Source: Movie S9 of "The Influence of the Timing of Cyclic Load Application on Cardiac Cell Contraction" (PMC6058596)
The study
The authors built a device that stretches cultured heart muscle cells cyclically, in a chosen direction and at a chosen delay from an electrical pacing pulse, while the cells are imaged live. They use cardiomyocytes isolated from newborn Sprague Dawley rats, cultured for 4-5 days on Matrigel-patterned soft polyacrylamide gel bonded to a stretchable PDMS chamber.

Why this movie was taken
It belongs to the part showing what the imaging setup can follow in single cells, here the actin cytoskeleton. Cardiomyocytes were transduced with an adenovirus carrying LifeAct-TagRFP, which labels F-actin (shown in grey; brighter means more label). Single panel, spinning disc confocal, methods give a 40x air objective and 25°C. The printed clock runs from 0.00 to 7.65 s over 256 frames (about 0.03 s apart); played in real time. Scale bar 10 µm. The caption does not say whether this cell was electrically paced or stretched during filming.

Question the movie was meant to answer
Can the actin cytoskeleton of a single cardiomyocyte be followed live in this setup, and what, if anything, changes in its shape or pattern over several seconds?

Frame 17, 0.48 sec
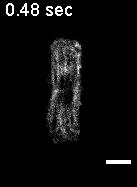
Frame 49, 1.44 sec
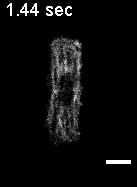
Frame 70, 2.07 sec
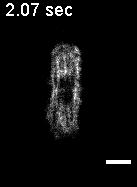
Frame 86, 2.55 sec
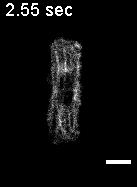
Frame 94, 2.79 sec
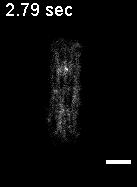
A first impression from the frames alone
Recovery stops at a shared intermediate length (about 38 µm), and the cell shortens again before it releases. Seen: in all four recoveries the cell lengthens from about 35 to 37.5-38 µm and pauses. It then draws in again (about 1 µm at 0.15-0.36 s, less than 0.5 µm at 2.31-2.43 s, 0.6 µm before 4.59 s, more in the last beat) before extending to rest. Known: a simple twitch recovers in one smooth phase, as the paced cells in the same study's bead recordings do. Inference: the myofibrils stay or become active again at intermediate calcium, through a long or secondary calcium release, an early afterdepolarisation, or sarcomere oscillation. Recurrence at nearly the same length suggests a property of this cell or its gel rather than a chance second beat. A step in an imposed stretch is less likely, because the length drifts inward during the pause.

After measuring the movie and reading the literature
Heart cell pauses partway through relaxing
In all four beats filmed in one newborn-rat heart cell, relaxation stopped about a third of the way, the cell held for about 0.2 to 0.45 seconds (clearly shortening again in two of the four), and then it let go.

What is missing comes first. Movie S9 is one cell, with no voltage, calcium, pacing or stretcher record, so the cause of what follows cannot be tested here.

A heart cell normally shortens, then lengthens in one sweep. This cell pauses on the way back in 4 of 4 beats. Three edge thresholds and a threshold-free length show it. Tracking the internal actin pattern, a 33.6 µm segment shortens by 8.05-8.16 µm, recovers to 61-65% of peak shortening, and holds there for about 0.2-0.3 s in three beats and 0.45 s in the last. The same tracker returned a synthetic single-phase recovery as single-phase, with at most 0.15 µm error. The reader's '38 µm' depends on threshold; the fraction of peak is more robust.

The second half of the claim is narrower. The cell clearly shortens again in 2 of 4 beats (0.93, 0.99 µm), modestly in one (0.45), and in one the rise (0.27) does not exceed the worst resting fluctuation (0.29).

The pause is in the top, middle and bottom thirds in every beat, so it is not one end relaxing while the other holds. Yet fine motion within the pause is only partly shared: half-to-half correlations are 0.55, 0.91, 0.29 and 0.55, and in beat 4 the lower half rises more than twice as far as the upper. Recovery is faster after the pause than before in 4 of 4, but over a larger excursion.

No pause has a focus dip. None of 8 beats in paced S1, S7 and S8 holds mid-recovery, and published traces of other cells are single-phase. Those cells are paced and carry other labels, so they are imperfect controls. S9's intervals, about 2.04 and 2.70 s, do not fit regular 1 Hz pacing; spontaneous beating is inferred.

The best explanation, at about 0.6, is prolonged or renewed activation of the cell: a long action potential, early afterdepolarisation or secondary calcium release, not separable here. Myofibril oscillation is the main rival (about 0.17): the uneven halves and a double hump in 1 of 4 beats favour it, while the known form needs 38-42°C. A second beat, passive recoil and imposed stretch are less likely. LifeAct or light effects are untested.

The paper shows S9 only as a still and a legend. The nearest paper opened reports aftercontractions within prolonged relaxation of drugged rat heart tissue. What remains is a recurrent instance in a single cell, with no drug reported: a new case of a known kind, resting on one cell and four beats.

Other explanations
1. Myofibril-intrinsic (SPOC/HSO-like) oscillation at intermediate calcium, about 0.17. For: two humps about 0.13 s apart in beat 4 (1/4 beats), near 7 Hz; weak half-to-half correlation in 3/4 pauses. Against: HSOs were reported at 38-42°C, methods here give 25°C; no repeated cycles in 3/4 beats. In S7, 3/3 paced beats re-lengthen while GCaMP is still high, so intermediate calcium does not always hold a cell; GCaMP lag limits this.
2. A second beat or stimulus arriving in relaxation, about 0.12. For: re-shortening; the paper describes second contractions after 20 min of stretch (Fig. 4B; scheme Fig. 3C). Against: none of 4 is a renewed full twitch and the level is similar each time. No stimulus log.
3. Passive gel or cell viscoelasticity, about 0.05. Against: re-shortening in 2/4 clearly. In beat 2 alone it is not excluded.
4. Imposed stretch, about 0.04. For: the 2.8-2.97 s dark gap resembles stretch focus loss and lasts about the 160 ms of Fig. 1E. Against: no pause has a focus dip; S1 stretch darkens the image in 3/3 applications. No stretcher log.
5. Edge, focus or registration artefact, under 0.02.
LifeAct or light toxicity could underlie reading 1 of the best explanation; untested.

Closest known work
NEAREST, opened (passages): PMC4160570, rat engineered heart tissue. 4-aminopyridine prolonged the action potential and relaxation and gave aftercontractions falling in relaxation, abolished by RyR2 or NCX inhibitors. Same: second activation inside a prolonged relaxation. Differs: drugged multicellular tissue, force at 37°C. Left as new: one cell, no drug reported, pause at 61-65% of peak in 4/4 beats, mapped along the cell.
PMC5742250, opened (passages): adult human myocytes; aftercontraction as a slope change in late relaxation, mechanical equivalent of an EAD. Differs: species, age, drugs, pacing.
PMC8617339, opened (passages): hiPSC-CM model; EADs produce aftercontractions. Simulation.
PMC7687892, opened (passages): neonatal rat sarcomere oscillations, about 7 Hz, 38-42°C. Same cell type; different temperature and waveform.
PMC8576398, not opened (abstract only): high Lifeact-GFP disrupts zebrafish cardiomyocyte actin and function.

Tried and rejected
Artefact of edge threshold: rejected. Artefact of registration: rejected by a synthetic single-phase recovery. One end relaxing while the other holds: rejected, all thirds pause in 4/4. Focus or splice artefact: no pause coincides.
S7 first beat showed a brief length dip near 0.8 s at the 0.4 threshold (216 to 211 px), which would have been against a clean control; it vanishes at 0.3 (222-226 px) and at 0.5 is within the scatter, so it is a threshold effect.
Left/right edge lengths show the pause on both sides, but left resting SD is 0.9 µm, so not used. S3/S6 traces unreliable. Beat interval against pause length: too few beats. My earlier draft called the tracked segment 38 µm; it is 33.6 µm. Checks failed.

